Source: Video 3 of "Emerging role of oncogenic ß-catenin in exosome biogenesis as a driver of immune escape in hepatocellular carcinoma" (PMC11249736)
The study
The authors change ß-catenin activity in human liver cancer cell lines, by knockdown or with a drug, and test whether this affects exosome release and immune cell infiltration into tumour spheroids.

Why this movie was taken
It is the control for a drug experiment. Huh7 cells, which have no ß-catenin mutation, received DMSO (the solvent) for 48 h; the companion movie shows cells given CHIR99021, a GSK3 inhibitor used to activate ß-catenin. Cells express CD63-pHluorin, the exosome marker CD63 joined to a pH-sensitive green fluorescent protein. It is dim inside acidic compartments such as multivesicular bodies and bright at neutral pH, as at the outer cell surface. TIRF microscopy lights only about the 100 nm nearest the coverslip. Single greyscale panel, live at 37 °C, filmed for 2 min; the methods give 10 images per second. Fluorescence was partly bleached with strong laser light before recording. No clock or scale bar is visible.

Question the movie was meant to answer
Does CD63-pHluorin signal at the base of a control cell change over time, and if so where, how often and how?

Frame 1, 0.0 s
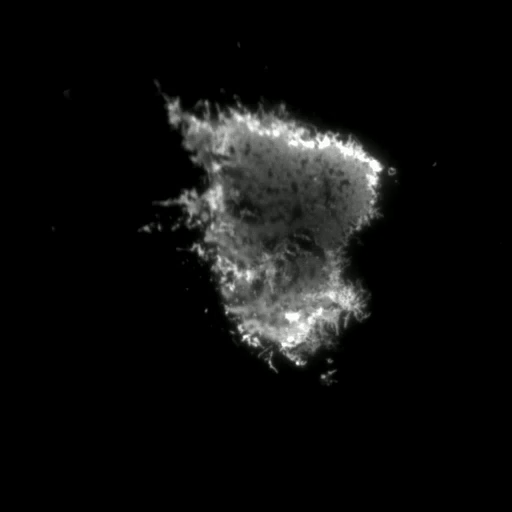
This Huh7 cell carries CD63-pHluorin in two pools: one on the plasma membrane, exposed to neutral medium and fluorescent, and one inside acidic multivesicular bodies, where protons quench it. The pHluorin faces the compartment's lumen, so when a multivesicular body fuses with the plasma membrane its interior is neutralised and the reporter lights up. In other cells this appears as an abrupt spot that fades over seconds or longer as CD63 spreads in the membrane or exosomes disperse. The movie asks how often, and where, this happens at the base of a cell without drug-activated ß-catenin.

At the start, the surface pool dominates despite the pre-bleach. The flat central base glows evenly and dimly, as expected for CD63 spread through adherent membrane. The margins are far brighter and fringed with fine protrusions, probably filopodia, retraction fibres and folds that stack more membrane in the evanescent field; local CD63 enrichment could add to this. Dark patches under the cell are probably membrane arched off the glass, or areas poor in CD63. The small ring and fragments outside the cell may be shed membrane or vesicles.

A few faint puncta dot the base, but one frame cannot tell a fresh fusion from a stable CD63 cluster or an attached vesicle. Only sudden brightening would suggest release.

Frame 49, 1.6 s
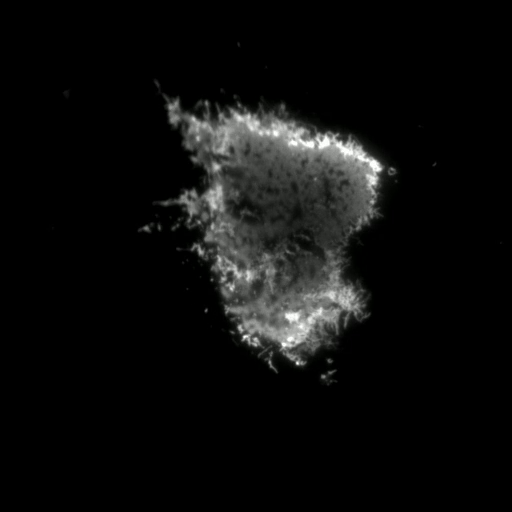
The cell probably made its first release event in this interval. A compact CD63-pHluorin spot appears in the spread lobe at its upper left margin, just inside the fringe of protrusions. It is absent through 0.8 s, present by about 1.1 s and still there at 1.6 s. This abrupt onset in one place, with no visible approach from the side, fits a multivesicular body fusing with the basal membrane, its lumen neutralised and its reporter unquenched. A vesicle or membrane fold moving closer to the glass could look similar. Because the spot persists for at least half a second, it is more than single-frame flicker, but whether it spreads, fades or stays will help show what it is.

Elsewhere, the puncta under the central base and the bright margins hold their places, so they look like stable surface CD63 rather than new fusions. The base dims slightly and broadly, most simply from continued bleaching.

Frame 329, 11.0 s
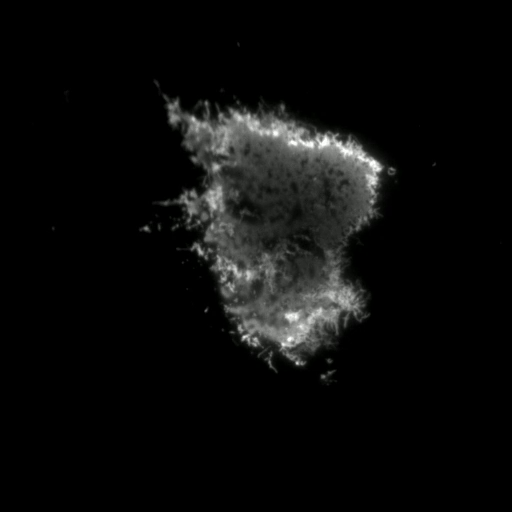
The cell probably fuses two more compartments, both toward the left side of its lower half. One CD63-pHluorin spot appears at 3.2 s near the left edge of the lower lobe and halves within about 0.6 s; another appears at 5.8 s at the left margin just above that lobe and halves in about 1.6 s. Each rises from the steady local signal between one sample and the next, then falls more slowly in place, the asymmetry expected when an acidic lumen opens to neutral medium and its CD63 then disperses.

The first candidate, in the upper left lobe, fades slowly: it takes about 4.6 s to halve and just over a quarter of its initial rise remains at 11.0 s. The neighbouring membrane dims far less, so bleaching alone is unlikely to explain the loss. Some CD63 or exosomes are probably held at this site while the rest spreads or drifts away. Re-acidification after a brief opening, or a bright vesicle lifting off the glass, could also remove signal.

The central base shows no comparably clear burst. Its punctum and dark patches hold their places, as does most of the fringe, while the surface pool keeps fading, most simply by bleaching.

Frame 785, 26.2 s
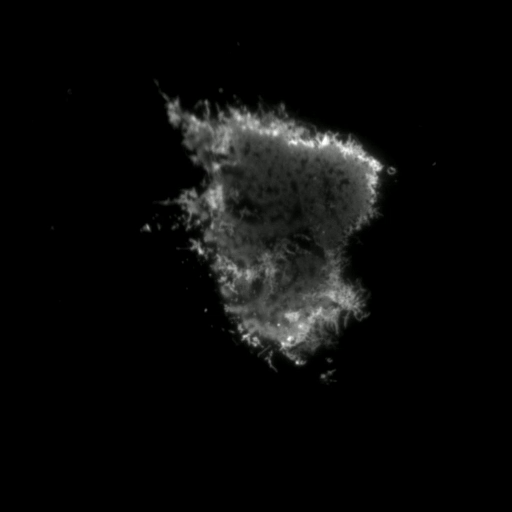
The cell now appears to release from about seven sites, including the central base. Two bright CD63-pHluorin spots open close together in the lower right of the main flat area at 11.4 and 12.6 s. The onsets are too local for a general change in adhesion and fit two multivesicular bodies opening to neutral medium. They fade in much the same way, halving in 1.8 and 1.4 s; the older one keeps a slightly longer tail, still faint at 26.2 s. As each core dims, signal rises just around it, so some CD63 probably spreads into the plasma membrane.

Other candidates open in the lower lobe (15.4 s), at the lower left of the central base (15.6 s) and under its upper part (19.0 s); the last two halve within 0.6 s. At 24.5 s one opens along the upper margin, and at 24.7 s another in the lower lobe, still at half its peak at 26.2 s. The very brief ones suit rapid dispersal or resealing, the slower ones retained CD63 or exosomes.

A speck that flares beside the lower left edge at 21 s shifts sideways on the bare glass, so it is better read as a mobile particle or protrusion tip than as fusion. The adherent base stays nearly static.

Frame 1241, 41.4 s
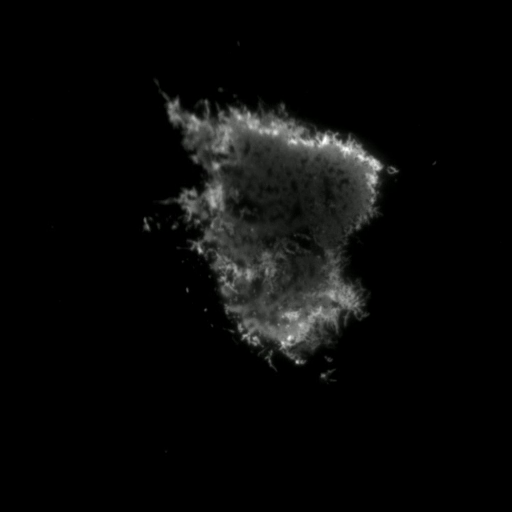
The cell keeps releasing at scattered sites, with five new candidate fusions under its base. A CD63-pHluorin spot opens at 28.1 s in the narrowed region below the dark arched patches; it takes about 4 s to halve and a quarter still remains at 41.4 s, with little spread around it, as expected if CD63 or exosomes are held at the site. Two more open in the lower lobe, at 31.7 and 34.7 s, and halve within about 2.5 s.

A fourth, at the lower left of the central base at 38.3 s, behaves differently. Its core loses a quarter or more within half a second while signal around it rises by about half, a halo that points to fusion delivering CD63 into the plasma membrane, where it diffuses away. A vesicle lifting off the glass would not leave such a halo. A fifth opens in the lower lobe at 41.3 s, its fate still open.

The lower-lobe spot from 24.7 s fades with a long tail. The total is about fifteen in 41 s, roughly twenty per minute, with no site clearly reused so far.

A bright fragment beside the left margin lengthens and hooks at its tip, while the adherent base barely changes shape.

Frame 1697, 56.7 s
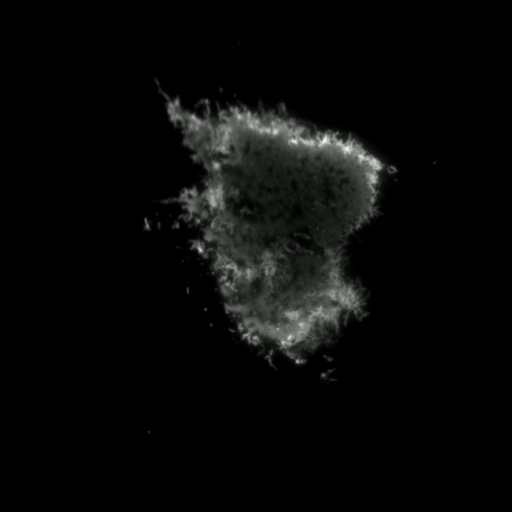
The cell continues to release at much the same pace, with five candidate fusions between 41.4 and 56.7 s. CD63-pHluorin spots open at 42.1 s on the right of the narrowed region, at 44.9 s in the upper part of the lower lobe, at 51.9 s beside the dark arched patches, at 54.1 s deeper in the lower lobe and at 55.9 s at the lower left of the central base. Each starts abruptly and decays in place, most halving in 1–2 s and the 54.1 s one in nearly 4 s. Several sit on brighter membrane and are weak or short-lived, so they are easily overlooked, but their sudden onset against a steady surrounding is the same as in the brighter events.

The total is about twenty in 57 s, consistent with multivesicular bodies reaching the basal membrane independently at a steady average rate. The lower lobe and the lower left of the central base contribute repeatedly.

The hooked fragment at the left margin straightens into a short rod, and most of the fringe and the dark patches barely move. Surface signal keeps fading, most simply by bleaching. A speck that lands on bare glass far from the cell at about 55 s is probably a particle from the medium; such arrivals could mimic release at the margin.

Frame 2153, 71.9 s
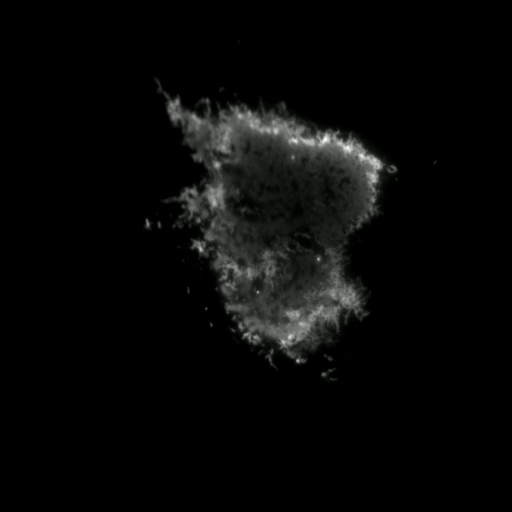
The cell pauses and then opens several compartments within two seconds. Two candidates come first, both in the lower lobe: at 57.7 s a CD63-pHluorin spot returns to the place that flashed at 34.7 s, and at 57.9 s another opens at the lobe's left edge. No clear onset follows for about 12 s. Then spots appear at 70.0 s in the left part of the lower lobe, at 70.2 s under the upper central base, at 70.4 s, weakly, in the lower right lobe, and at 71.8 s in the narrowed region, almost where one opened at 28.1 s. The surrounding membrane does not brighten with them, so a focus shift or a general move toward the glass is unlikely; separate multivesicular bodies opening fits better.

The count is now about twenty-six in 72 s. At that rate, independent events would often produce both a 12 s gap and four onsets within 2 s, so neither requires a cell-wide trigger. A calcium rise, which promotes exosome release in breast cancer cells (PMC6080937), remains possible, but this reporter cannot show it.

The repeats at old sites may mean that several vesicles dock there, or that one compartment reopens. The speck on bare glass has gone, and the base remains nearly static.

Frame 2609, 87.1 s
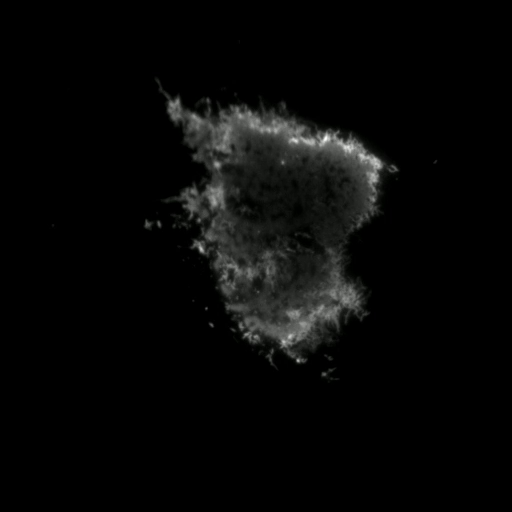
The cell's clustered candidates decay in place, each at its own pace, which supports fusion over passing vesicles. The CD63-pHluorin spot in the narrowed region halves in about 1.2 s and the upper central one in about 3.4 s, both with signal growing around the fading core. The spot in the left part of the lower lobe takes over 6 s to halve, does not spread measurably and keeps about a third of its rise at 87.1 s. The first two probably lost CD63 largely by diffusion in the membrane; the third more likely holds CD63 or exosomes at the site.

About six more candidates open. One is weak, in the upper left lobe at 74.0 s; another, weak and brief, lies toward the lower lobe at 78.2 s. Under the upper base they appear at 79.2, 81.2 and 85.6 s, the last the brightest and still at half its peak at 87.1 s; another opens left of the arched membrane at 86.4 s. The 79.2 and 85.6 s spots lie near the 70.2 s site but not on it, so this patch may be locally favoured, perhaps because multivesicular bodies are delivered there.

The count is about thirty-two in 87 s, and the adherent base stays nearly static.

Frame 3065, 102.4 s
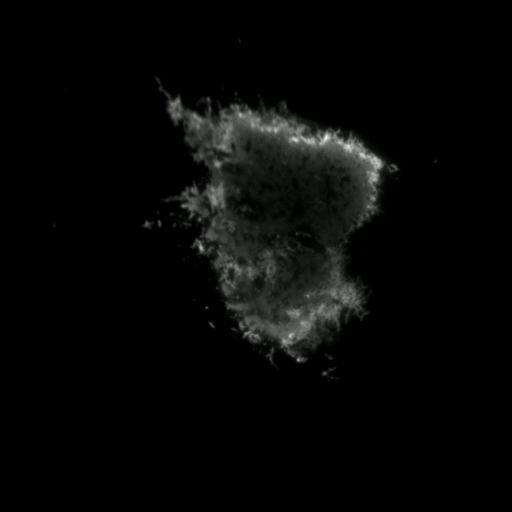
The cell keeps releasing, with about eight candidates in 15 s, and now returns repeatedly to places that have flashed before. CD63-pHluorin spots open at 87.8 s left of the arched membrane, next to but distinct from the 86.4 s one, and at 89.2 s near the left margin and in the upper left lobe, where one opened at 74.0 s. At 91.0 s a spot opens on the 86.4 s site, at 91.8 s one returns to the 81.2 s site under the upper left of the central base, and at 97.8 s one returns to the 57.9 s site at the left edge of the lower lobe. At 98.4 s a bright spot opens at the right margin and halves in 2 s.

Returns this exact, within a spot's width, are several times commoner than scattered sites would give. Multivesicular bodies may dock repeatedly at favoured patches, or one compartment may open, reseal, re-acidify and open again; the reporter cannot separate these.

The lower right lobe spot is different. It flickers on at 94.4 s at the 70.4 s site, brightens again at 98.4 s and then persists, more like CD63 or exosomes retained at the membrane, or a growing cluster, than a dispersing burst. The base stays nearly static.

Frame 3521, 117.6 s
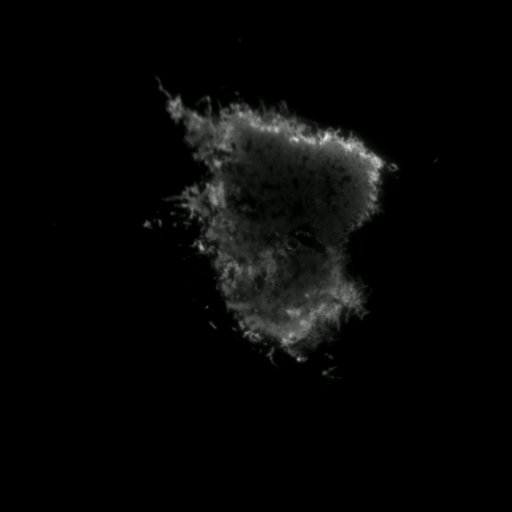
The cell slows modestly, with four candidate fusions in 15 s. CD63-pHluorin spots open at 105.6 s under the right of the central base, at 106.0 s in the lower lobe close to the 44.9 s site, at 111.2 s to the left of the arched membrane and at 111.6 s under the upper right of the base. All start abruptly and halve in 0.6–1.4 s; the brightest, at 111.2 s, is down to about a fifth of its rise by 117.6 s. Sudden onset and loss in place fit multivesicular bodies opening to neutral medium and CD63 then dispersing, although brief contact of a bright vesicle with the base remains possible for the weakest.

The lower right lobe spot hardly fades, so it probably marks CD63 or exosomes held at the membrane, or a stable cluster, which makes its count as a fusion less secure.

The total is about forty-four candidates in 118 s, roughly twenty-two per minute, and very dim openings could be missed. The quieter and busier stretches are no more uneven in time than independent events would be, although their sites repeat. The adherent base stays nearly static, so this control cell shows frequent local flashes without drug-activated ß-catenin; any drug effect needs comparison across many cells.

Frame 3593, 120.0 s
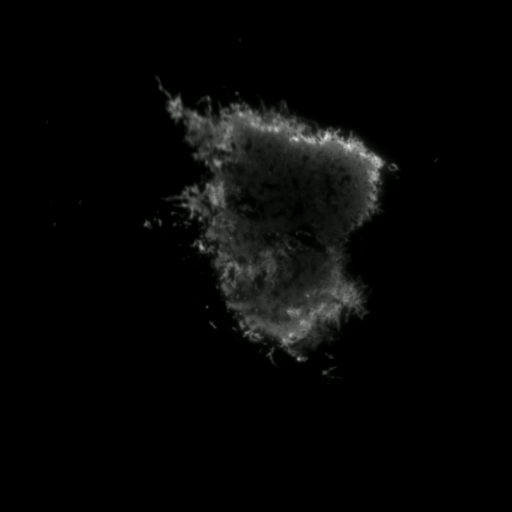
The cell makes no clear new fusion in the final 2.4 s. At the roughly twenty-two candidates per minute seen so far, such a gap is expected about two times in five, so it says nothing about secretion stopping. The lower right lobe spot still holds its place about 20 s after it brightened and is only slightly dimmer, which favours CD63 or exosomes retained at the membrane, or a stable cluster, over free diffusion into the surface.

A new speck lands on bare glass well to the left of the cell at about 118.3 s, beyond it another that has sat there, on and off, since the start. They are probably particles from the medium; they could include released exosomes, but nothing traces them to this cell. Such arrivals keep the marginal candidates less certain than those under the base.

The dark patches, arched membrane and fringe stay put, so over two minutes the control cell shows brief, local CD63-pHluorin flashes, some at repeated sites, on a nearly static adherent surface.

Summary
The Huh7 cell displays CD63-pHluorin on its surface and should hold a quenched pool in acidic multivesicular bodies. When such a compartment fuses with the basal membrane, protons escape and the reporter lights up. About forty-four abrupt, compact flashes in 120 s could be fusions. The first appeared in the upper left lobe by about 1.1 s; others continued to 111.6 s, with about 12 s without a clear onset (57.9–70.0 s) and then four within 2 s. Most halved in about 1–2 s and faded in place; some left tails of 10 s or more, and the lower right lobe spot persisted for about 20 s. Around many fading cores the signal briefly rose, so some CD63 probably spread into the membrane. The dark patches, arched membrane and marginal fringe barely moved, so large adhesion changes do not explain the flashes. Surface signal declined broadly, most simply by bleaching, most steeply in the first half minute.

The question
Partly answered. CD63-pHluorin does change at the base of this control cell: local flashes occur about twenty-two times per minute, under the central base, narrowed region, lower lobe and margins. They start within about 0.2–0.4 s and decay more slowly; equally abrupt losses are much rarer. The clearest are at 11.4 and 12.6 s, 38.3 s, 70.0–71.8 s, 85.6 s and 111.2 s. The count is approximate: the movie was examined every 0.2 s, weak events may be missed and some marginal ones may be protrusions. A mobile speck beside the lower left edge was excluded. The flashes fit multivesicular body fusion, but neither exosomes nor a pH change is shown directly. They are also short: CD63-pHluorin signals in HeLa cells lasted 107 s on average, against 2 s for the membrane cargo VAMP2 (PMC5839777), so some could be other CD63 carriers or lysosomes. One cell cannot reveal a drug effect; the single CHIR99021 cell gave fewer detections (6 against 43 by the same criterion), but it is smaller and shaped differently.

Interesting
1. Flashes end in different ways. The 38.3 s spot lost its core within a second while a halo grew, as CD63 diffusing in the membrane would; the 70.0 s spot took over 6 s to halve without measurable spread. Full fusion, resealing or retained exosomes could explain this. Acidifying the medium would quench exposed CD63 but spare resealed compartments. Tetherin may not be the tether: its loss did not shorten the signal in HeLa cells (PMC5839777).

2. Some sites flash again within a spot's width, for example 34.7 and 57.7 s, 57.9 and 97.8 s, 81.2 and 91.8 s. There are eight such pairs, against one to three expected by chance, whereas the timing is no more clustered than random. Favoured docking sites or one compartment reopening would both fit. A pH-insensitive second tag on CD63 would show whether a new vesicle arrives.

3. CD63-bearing fragments and a small ring remain on the glass beside the cell throughout, some changing shape between 26.2 and 56.7 s. They may be retraction fibre remnants, exosome deposits such as those other cells leave on these fibres (PMC7190671), migrasomes or still-tethered protrusions; confidence is low. A membrane dye, tetraspanin-4 labelling and longer movies of migration would distinguish them.

